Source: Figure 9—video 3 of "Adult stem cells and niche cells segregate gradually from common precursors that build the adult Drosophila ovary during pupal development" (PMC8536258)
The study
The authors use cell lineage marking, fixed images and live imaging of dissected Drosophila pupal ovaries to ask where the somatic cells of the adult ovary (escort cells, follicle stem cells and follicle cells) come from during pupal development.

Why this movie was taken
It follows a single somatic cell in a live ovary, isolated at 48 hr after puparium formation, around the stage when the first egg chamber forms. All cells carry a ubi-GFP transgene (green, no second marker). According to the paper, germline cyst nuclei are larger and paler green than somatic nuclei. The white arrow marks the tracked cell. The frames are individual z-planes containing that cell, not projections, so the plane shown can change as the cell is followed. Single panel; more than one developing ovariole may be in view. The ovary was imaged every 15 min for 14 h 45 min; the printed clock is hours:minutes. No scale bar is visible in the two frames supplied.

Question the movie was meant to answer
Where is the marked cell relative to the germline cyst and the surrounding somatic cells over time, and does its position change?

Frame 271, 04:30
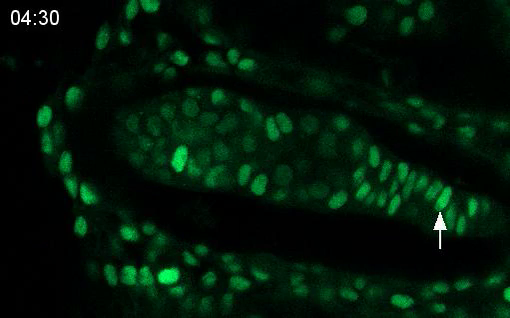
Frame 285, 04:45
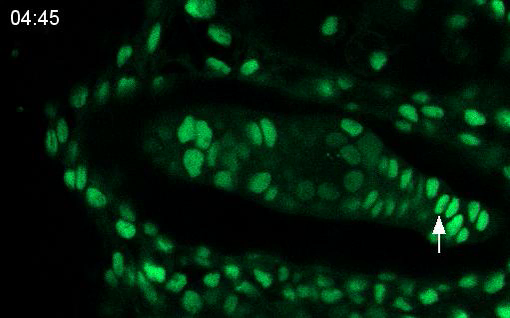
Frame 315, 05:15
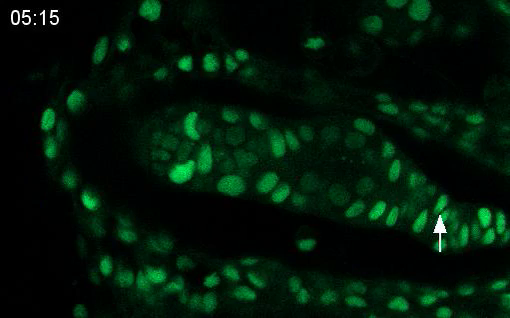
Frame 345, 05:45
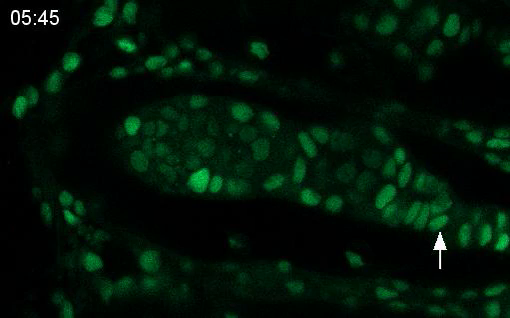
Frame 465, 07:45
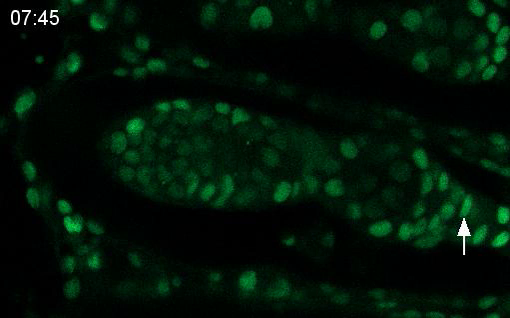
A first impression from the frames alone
The cyst comes to a waiting posterior somatic cell, which becomes part of its covering without entering the germarium. Seen: the marked nucleus starts several somatic levels behind the pale germline nuclei and barely advances. The cyst closes the gap mainly at about 04:30-06:00 and 07:45-09:45, and the cell ends in the somatic row around the chamber. Established: adult follicle cells come from stem cells inside the germarium. Inference: the first follicle may recruit cells by advancing into a prepositioned pool, an additional route to a follicle cell.

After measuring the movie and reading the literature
First egg chamber collects cells waiting behind it
As the first fly egg chamber forms, a germ-cell cluster moves backward into a column of body cells, and one cell followed from well behind it ends up in the chamber's covering, which the authors already report for this same cell.

What could not be tested comes first. The movie shows one plane per time point, so I could not track the cell in 3D, and ubi-GFP shows neither fate nor what moves the cyst.

In the adult fly, follicle cells arise from stem cells inside the germarium. Here one marked somatic cell begins in the column behind the germarium and ends on the first egg chamber. The first reader proposed that the germline cyst comes to the cell, as a separate route to a follicle cell.

The core observation holds for this 1 cell. There are 60 distinct time points. The gap between cyst and cell falls from about 172 to 14 px by 09:45. Two interleaved sets of readings agree, at -13.0 and -12.8 px/h. Between 01:15 and 09:45 the cyst travels about 210 px posteriorly against the sheath tip and the cell about 90; with drift correction, about 140 and 20. The cyst therefore does most of the closing, and the cell's net motion is away from the germarium.

Two details need correction. The named intervals are locally faster, but the fastest closure is at 0-2 h and half is done by 04:00. The interval from 04:30 leans on one outlier, and the one from 07:45 on one plane-sensitive step. And the cell is displaced rather than simply waiting. Two arrow steps exceed nuclear spacing; the nuclei look continuous, but a switch is not excluded.

In a second ovariole, 2 of 3 marked stalk cells reach the cyst and 1 stays in the stalk. That makes 3 of 4 marked stalk cells in 2 ovarioles. A 40-hour ovary shows only the early phase; two other movies are of the same ovary.

The source paper reports this. The cell is the white cell of Figure 9 and its supplement 2, and is drawn in the Figure 5 model. The text says distant basal stalk cells moved onto the cyst and that posterior cells were not seen entering the germarium. Fixed stages, cell counts and lineages agree. It also shows cells moving anteriorly along the cyst, so active cell movement may contribute. A later paper describes the cyst invading these cells, and adds that they descend from cells that left the germarium earlier: the route differs in time and place, not in ancestry.

The reading is right but already published from this very cell. Only an unreplicated gap curve is added. I score it low.

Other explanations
1. Arrow changes nuclei (5-10%). For: two steps above nuclear spacing, single planes. Against: nuclei look continuous; authors tracked in Zen software; same behaviour for 2 of 3 cells in video 4.
2. The cell crawls anteriorly to a stationary cyst as the main cause (about 3%). Against: its net motion is posterior in both references. A contribution from active movement over the cyst is not excluded: red cells in Fig 8C move anterior along the cyst and follicle cells do so after budding. Not separable here.
3. Drift or plane artefact (about 2%). For: plane-dependent jumps up to about 30 px. Against: the gap is drift-free, its fall is about 158 px, and the two reading sets agree.
4. Final fate is polar, stalk or basal-stalk rather than main-body follicle cell (15-20%; compatible with the best explanation). For: posterior position, and polar cells at each end by 60 hr. No marker tests it.

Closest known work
Nearest: PMC8536258 (opened; the source): same cell, movie and conclusion. Left as new: only my gap curve and cell-versus-cyst displacement, from one ovariole.
PMC13291918 (opened at passages): posterior cells 'are then invaded by a germline cyst that is released from the germarium and migrates a considerable distance', as those cells move anteriorly along it. It concludes they descend from intermingled cells that earlier left the germarium, so 'without entering the germarium' holds for the imaging window, not for ancestry.
PMC13535104 (opened at passages): oldest-follicle posterior clone patches may derive from basal stalk cells, citing the source; lineage data, no live imaging in passages read.
PMC7000915 (opened at passages): bond-positive putative follicle progenitors behind the intermingled cells in the larva; an earlier pool, not the cyst's advance.

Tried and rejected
Automatic pale-nucleus classification failed. Phase-correlation and sheath-tip references are both affected by plane and kept only as two bounds. Video 4 arrow coordinates were extracted, but the ovariole curls, so only a visual reading is used. My first reading that there was one late fast bout at 08:30-09:45 was weakened by the second set of time points (37 px already at 08:00) and dropped. My earlier statement that little closure occurs at 04:30-06:00 was too strong: the slope is -24+-10 px/h, dependent on one outlier.

